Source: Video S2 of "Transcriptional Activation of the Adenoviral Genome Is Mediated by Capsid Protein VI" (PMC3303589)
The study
The authors ask what protein VI, an internal capsid protein of human adenovirus 5, does in the nucleus at the start of infection, looking at PML nuclear bodies and the cellular transcriptional repressor Daxx. VI-M1 is protein VI with its PPSY motif mutated to PGAA, so it no longer binds Nedd4 ubiquitin ligases.

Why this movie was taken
To follow Daxx and PML live after adding purified protein without virus. Human U2OS cells express Daxx-mCherry and PML-GFP. The left of two neighbouring cells is injected in the cytoplasm with bacterially made VI-M1 (0.3 µg/µl); the right cell is not injected. Left panel: Daxx-mCherry. Middle: PML-GFP. Right: overlay (Daxx red, PML green, overlap yellow). In the first two panels blue and red appear to be display colours for empty and saturated pixels (our reading). Single confocal plane, every 20 s: 10 frames before injection, 40 after, with a gap of about 1–2 min for injection. The printed clock (min:s) runs from -03:20 to 13:00. No scale bar.

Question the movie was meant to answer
Does the distribution or behaviour of Daxx and PML change after VI-M1 injection, and if so how and when?

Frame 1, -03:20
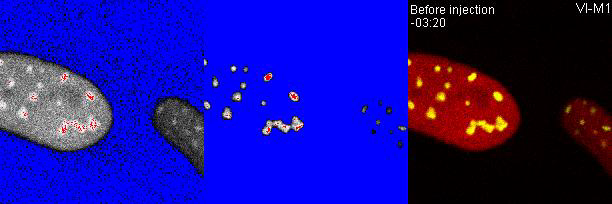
Two human U2OS nuclei hold their Daxx in two pools, one dissolved in the nucleoplasm and one concentrated at PML nuclear bodies. From other work, PML builds the shell of these bodies and is heavily SUMO-modified; Daxx docks through its SUMO-interacting motifs and exchanges continually with the nucleoplasm. In many cells Daxx works with ATRX to load histone H3.3 and silence DNA, but U2OS cells lack ATRX [PMC10137841], so here Daxx can be followed without that partner. Daxx restrains adenovirus 5 replication, and the virus counters it in several ways [PMC10152602].

The experiment asks whether protein VI alone, without genome or other viral proteins, can disturb this arrangement. VI-M1 will be delivered to the cytoplasm, so it must reach the nucleus or act indirectly, and any effect should not need Nedd4 binding.

Before injection, the target cell looks undisturbed: Daxx-mCherry fills the nucleus and is barely detectable in the cytoplasm, and its foci coincide with PML-GFP. PML forms about a dozen separate bodies plus an irregular chain, probably bodies touching or fused, perhaps encouraged by overexpression. A darker Daxx-poor area is probably a nucleolus. The uninjected neighbour has the same layout at lower expression, providing an internal control. Daxx in the brightest bodies is partly saturated, so small early losses there could go unseen.

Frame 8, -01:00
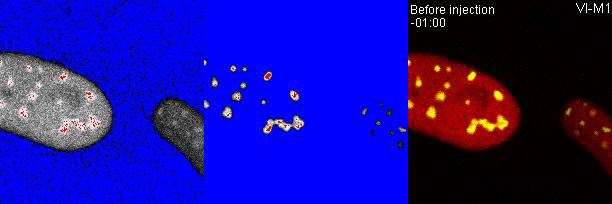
Daxx and PML hold a steady state in both cells over these 140 s. Each PML body in the target nucleus keeps its position relative to its neighbours, and Daxx stays concentrated at the bodies above an unchanged nucleoplasmic pool and an equally empty cytoplasm. The small differences in saturated pixels are no more than flicker between neighbouring frames.

Steady does not mean static. Photobleaching work elsewhere shows Daxx exchanging at PML bodies within seconds to minutes, so binding and release are probably balanced here. The bodies hardly move, probably because surrounding chromatin confines them, and the irregular chain neither rounds up nor separates, so any fusion or relaxation must be slow.

Repeated imaging alone therefore causes no obvious Daxx release or bleaching in either cell. This sets a baseline against which a change within minutes of injection would stand out, although the injection itself could also disturb the cell or shift the focal plane.

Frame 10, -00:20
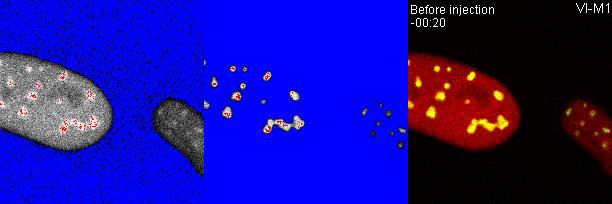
Nothing has visibly changed: the Daxx and PML steady state holds up to the last frame before injection. In the target nucleus Daxx still marks the same PML bodies above an even nucleoplasmic pool, the chain keeps its outline, and the cytoplasm stays nearly free of Daxx. The neighbour is equally stable.

In this last frame the PML signal dips slightly in two bodies near the nuclear edge and rises slightly in several deeper in the nucleus. Opposite changes in a single frame, with every body still in place, fit a small tilt or axial shift through one confocal plane better than PML moving between bodies.

The baseline therefore covers three minutes. An effect of VI-M1 should appear in the injected cell only, involve many bodies in the same direction, and persist. A neighbour that stays unchanged would argue against imaging damage, but it cannot control for the mechanical stress of injection.

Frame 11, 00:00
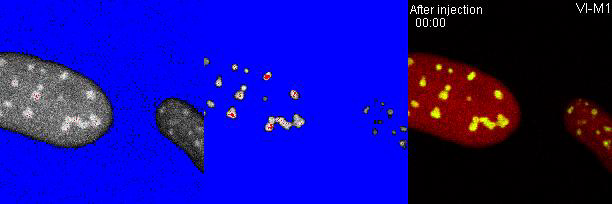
The injected cell has already lost nuclear Daxx across the injection gap of about 1–2 min, although its PML bodies and the Daxx enrichment at them survive. Daxx-mCherry is about a fifth lower in the nucleoplasm and is also dimmer at the bodies, where most saturation is gone, while the uninjected neighbour stays within its own pre-injection range. Daxx simply moving from bodies into the nucleoplasm should have brightened the nucleoplasm, so protein has probably left the nucleus, been degraded, or become invisible.

The cytoplasm cannot yet say where it went. The empty field darkens everywhere, also far from both cells, which looks like a changed detector baseline; faint cytoplasmic Daxx could now lie below the display cutoff.

The needle may contribute. The bodies have shifted slightly relative to one another, the probable nucleolus is less distinct, and PML rises in some bodies but falls along part of the chain, as a slightly deformed or refocused nucleus would show. Summed over the bodies, however, PML-GFP falls only a few per cent, so refocusing alone poorly explains the Daxx loss. Leakage after puncture and a fast VI-M1 effect remain open, since the neighbour was not punctured. This frame becomes the new reference for slower changes.

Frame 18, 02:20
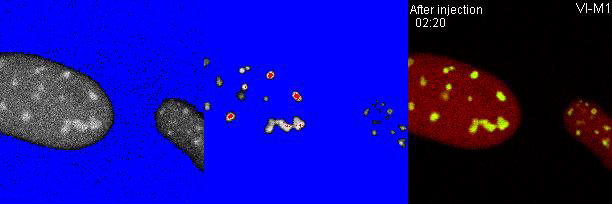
The injected cell is gradually losing nuclear Daxx while its PML bodies persist. Over these 140 s Daxx-mCherry dims by about 15% in both pools, the nucleoplasm and the bodies, whereas PML-GFP holds or rises in several bodies near the nuclear edge and the chain stays intact. Daxx therefore falls relative to PML at the same sites, which a focus shift alone cannot explain. The neighbour's Daxx changes little, arguing against general bleaching.

The loss seen across the injection gap thus continues rather than recovering. Daxx exchanges with the nucleoplasm, so draining that pool would also lower bound Daxx. VI-M1 may be promoting release or export, but leakage after puncture remains possible. The cytoplasm shows no clear gain, though Daxx diluted there could go undetected.

Some PML bodies also dim, probably by leaving the focal plane, and two small ones move abruptly closer in the last 20 s, suggesting that their local confinement has loosened or the nucleus is deforming.

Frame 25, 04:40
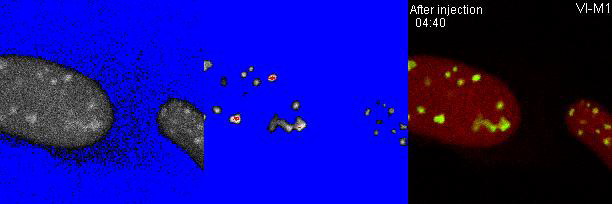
Daxx is now visible in the cytoplasm of the injected cell, and the nuclear pool drains faster. Until 04:00 the cytoplasm stays nearly empty while the nucleoplasm slowly fades, losing about 9% in 100 s. By 04:20 a faint Daxx signal appears beside one flank of the nucleus, by 04:40 it has spread around the nuclear tip, and the nucleoplasm loses another 9% in those 40 s. The neighbour shows no such change.

The true start is uncertain. The display's low cutoff hides dilute Daxx, and the onset coincides with a jump in the focal plane: the PML signal in plane halves between 02:20 and 04:00, then partly returns at 04:20 as several bodies reappear in new places. The one-sided start may only mark where the cytoplasm is thicker. Faster export through pores, a more permeable envelope (protein VI can disrupt membranes) or leakage after puncture could each supply this Daxx; the frames do not distinguish them.

PML-GFP remains in bodies inside the nucleus, and some stay bright while their Daxx weakens, so Daxx loss does not require body disassembly. The bodies also shift relative to one another more than before injection. One dims and then recovers, and the chain fades partly in both channels, probably through movement across the focal plane.

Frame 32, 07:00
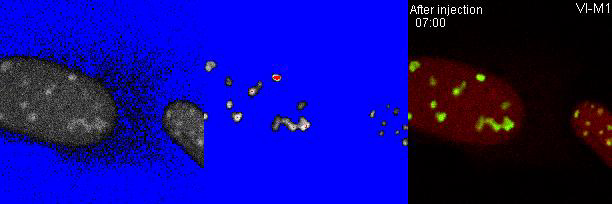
The injected cell keeps losing nuclear Daxx to its cytoplasm, as a steady drain rather than a burst. Cytoplasmic Daxx strengthens gradually around the nuclear tip, reaching both flanks by 07:00, while the nucleoplasm loses about another quarter and the envelope still holds a sharp difference. The neighbour's Daxx stays confined to its nucleus at unchanged brightness.

Soluble protein should spread through cytoplasm within seconds, so the minutes-long widening, densest beside the nucleus, probably shows progressively thinner cytoplasm crossing the display cutoff as the pool grows. Widespread envelope permeability and faster export through pores both fit.

PML stays in bright bodies, and the chain remains whole and regains PML signal, so its earlier fading was probably a focus effect. Its Daxx remains weak, though not absent.

Several small bodies near one flank draw together over two minutes into a touching cluster, perhaps fusing, and another pair also closes up. Their chromatin confinement has probably loosened, or the nucleus is deforming.

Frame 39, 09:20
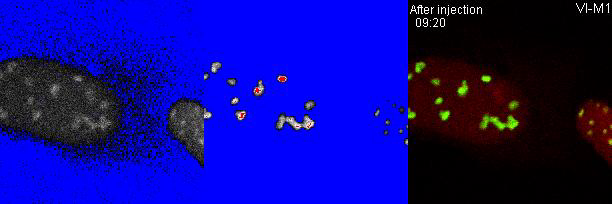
Daxx in the injected nucleus no longer simply follows PML. The nucleoplasmic pool fades by nearly 30% while cytoplasmic Daxx persists around the nucleus, and a diffuse Daxx patch with no PML-GFP counterpart emerges near the nuclear tip. The patch is faint from about 07:40 and clear from 08:40. Relative to the nucleoplasm it rises from about 1.1-fold to 1.5-fold, yet its own brightness falls slightly, so a slow-leaving pool is being exposed as its surroundings drain; no net accumulation is seen. It lies about where the Daxx-poor probable nucleolus was before injection, so Daxx held in or around a nucleolus is one candidate. Condensed chromatin is another: in mouse cells lacking PML, Daxx associates with it [PMC5386546].

Several PML bodies, including one beside the patch, now show Daxx more distinctly above the dimmer nucleoplasm, because this excess hardly changes while the nucleoplasm falls. The soluble pool is therefore draining faster than the bound pool, and Daxx is not being stripped completely from PML. The neighbour keeps its nucleoplasmic Daxx unchanged, so bleaching does not explain the loss, even though a few of its PML bodies dim slightly.

PML bodies remain bright and the chain stays whole. One close pair separates and rejoins, so at least these contacts are reversible rather than stable fusion.

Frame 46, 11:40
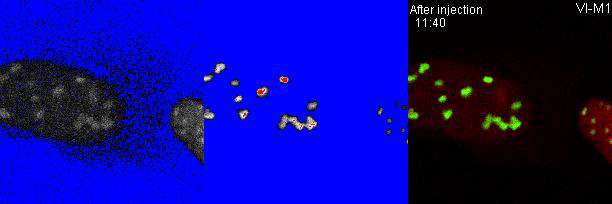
The injected cell's nucleoplasmic Daxx keeps draining, leaving mainly Daxx that is held in place. The nucleoplasm loses about another 30% in these 140 s, to roughly a quarter of its level just after injection, and from about 11:00 scattered points inside the nucleus fall below the display cutoff. The Daxx excess at the PML bodies and chain stays almost constant meanwhile. Bound Daxx therefore does not simply follow the soluble pool; it probably unbinds slowly or rebinds locally.

The PML-free Daxx patch stays in the same place beside the nuclear tip and dims slowly while its surroundings dim faster. This favours a retained, bound pool over continuing recruitment, though its binding partner remains unknown.

Cytoplasmic Daxx has stopped building up and now weakens as the nucleus drains. Dilution into unseen cytoplasm, degradation or loss from the cell could explain this; export alone would not make the cytoplasm fade. The neighbour's Daxx remains nuclear and just as bright, so general bleaching or drift is unlikely.

PML remains in bright bodies and an intact chain, so Daxx loss is still not accompanied by PML body dispersal.

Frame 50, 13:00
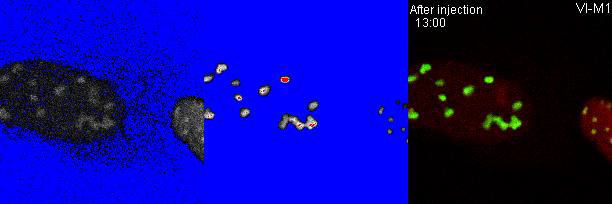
The injected cell is still draining: its nucleoplasmic Daxx falls by almost another fifth in these last 80 s, a similar fractional pace to before. The nucleoplasm still holds more Daxx than the thin cytoplasmic pool, which also weakens slightly, so the envelope has not let the two fully equalise. Daxx at the PML bodies and chain keeps nearly the same excess over the nucleoplasm, and the PML-free patch, all in place, is now about twice as bright as its surroundings, fitting slow exchange from bound sites.

PML-GFP stays in the same separate bodies and whole chain; one body loses its saturation, but none disperses.

Overall, after VI-M1 injection Daxx leaves the nucleoplasm over minutes, becomes visible in the cytoplasm from about 04:20 and partly drains from PML bodies that survive. The neighbour keeps its nuclear Daxx. If VI-M1 causes this, Nedd4 binding is dispensable, but without a cell injected with buffer or another protein, this movie alone cannot separate VI-M1's action from injection damage, or export from leakage.

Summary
PML builds nuclear bodies that hold Daxx, and bound Daxx is known from other work to exchange with a nucleoplasmic pool. From -03:20 to -00:20 both cells keep this steady state. By 00:00, after injection, nucleoplasmic Daxx-mCherry in the target is already about a fifth lower. It falls in nucleoplasm and bodies by 02:20, then drains faster from about 04:00, as Daxx becomes visible in the cytoplasm (04:20) and surrounds the nuclear tip by 07:00. From about 08:40 the draining nucleoplasm leaves a clear Daxx patch without PML. By 13:00 the nucleoplasm holds roughly a fifth of its 00:00 level and is still falling, and cytoplasmic Daxx has weakened from its peak near 08:00. PML-GFP stays in bright bodies and an irregular chain, although several bodies rearrange. Daxx bound per PML falls by about a third by 04:40 and little after 07:00, although the nucleoplasm keeps draining, so a retained fraction does not simply follow the soluble pool. The neighbour keeps its nuclear Daxx at practically constant brightness.

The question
Yes, Daxx changes: after injection it falls in the nucleus over minutes and partly appears in the cytoplasm, while PML bodies persist. Compare -00:20 with 04:40, 09:20 and 13:00; the overlay shifts from Daxx–PML overlap to mostly PML. The movie answers what and when clearly, but how only partly. The neighbour argues against general bleaching. No cell here received buffer or another protein, but the study's companion movies help. Wild-type VI gives the same course, with cytoplasmic Daxx appearing at about 04:20–05:00. A cell injected with truncated VI (delta54) loses Daxx from its bodies only briefly and shows no comparable cytoplasmic Daxx. Puncture alone is therefore an unlikely cause, though these are single cells. Export, envelope leakage and degradation remain possible; Daxx is known to leave nuclei through CRM1 [PMC12295420]. If VI-M1 is responsible, neither virus nor Nedd4 binding is needed.

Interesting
1. A Daxx patch without PML emerges about where the Daxx-poor probable nucleolus lay before injection. It never brightens in absolute terms; it fades more slowly than its surroundings, so it is probably a retained pool. Similar patches appear over initially Daxx-poor areas in the wild-type VI cell. The patch is clear; its identity is uncertain. Nucleolar and heterochromatin markers, plus photobleaching, would test this.

2. PML bodies that barely moved before injection then shift, touch and sometimes separate, while the chain never rounds up. Chromatin confinement may loosen, or the nucleus may deform. Moderately sure of the movement, unsure of the cause, because the focal plane also shifts, notably between 02:20 and 04:20. Tracking bodies in 3D with labelled chromatin after VI-M1 or buffer injection would test it.

3. Cytoplasmic Daxx appears minutes after nuclear loss begins, and a nuclear–cytoplasmic difference remains at 13:00. This could mean slow export or limited envelope permeability. The display cutoff and a focal jump at 04:20 blur the onset, but the similar delay and faster draining in the wild-type VI cell suggest a real two-step course. Raw intensities, a CRM1 inhibitor and an inert nuclear fluorescent protein would help separate these.

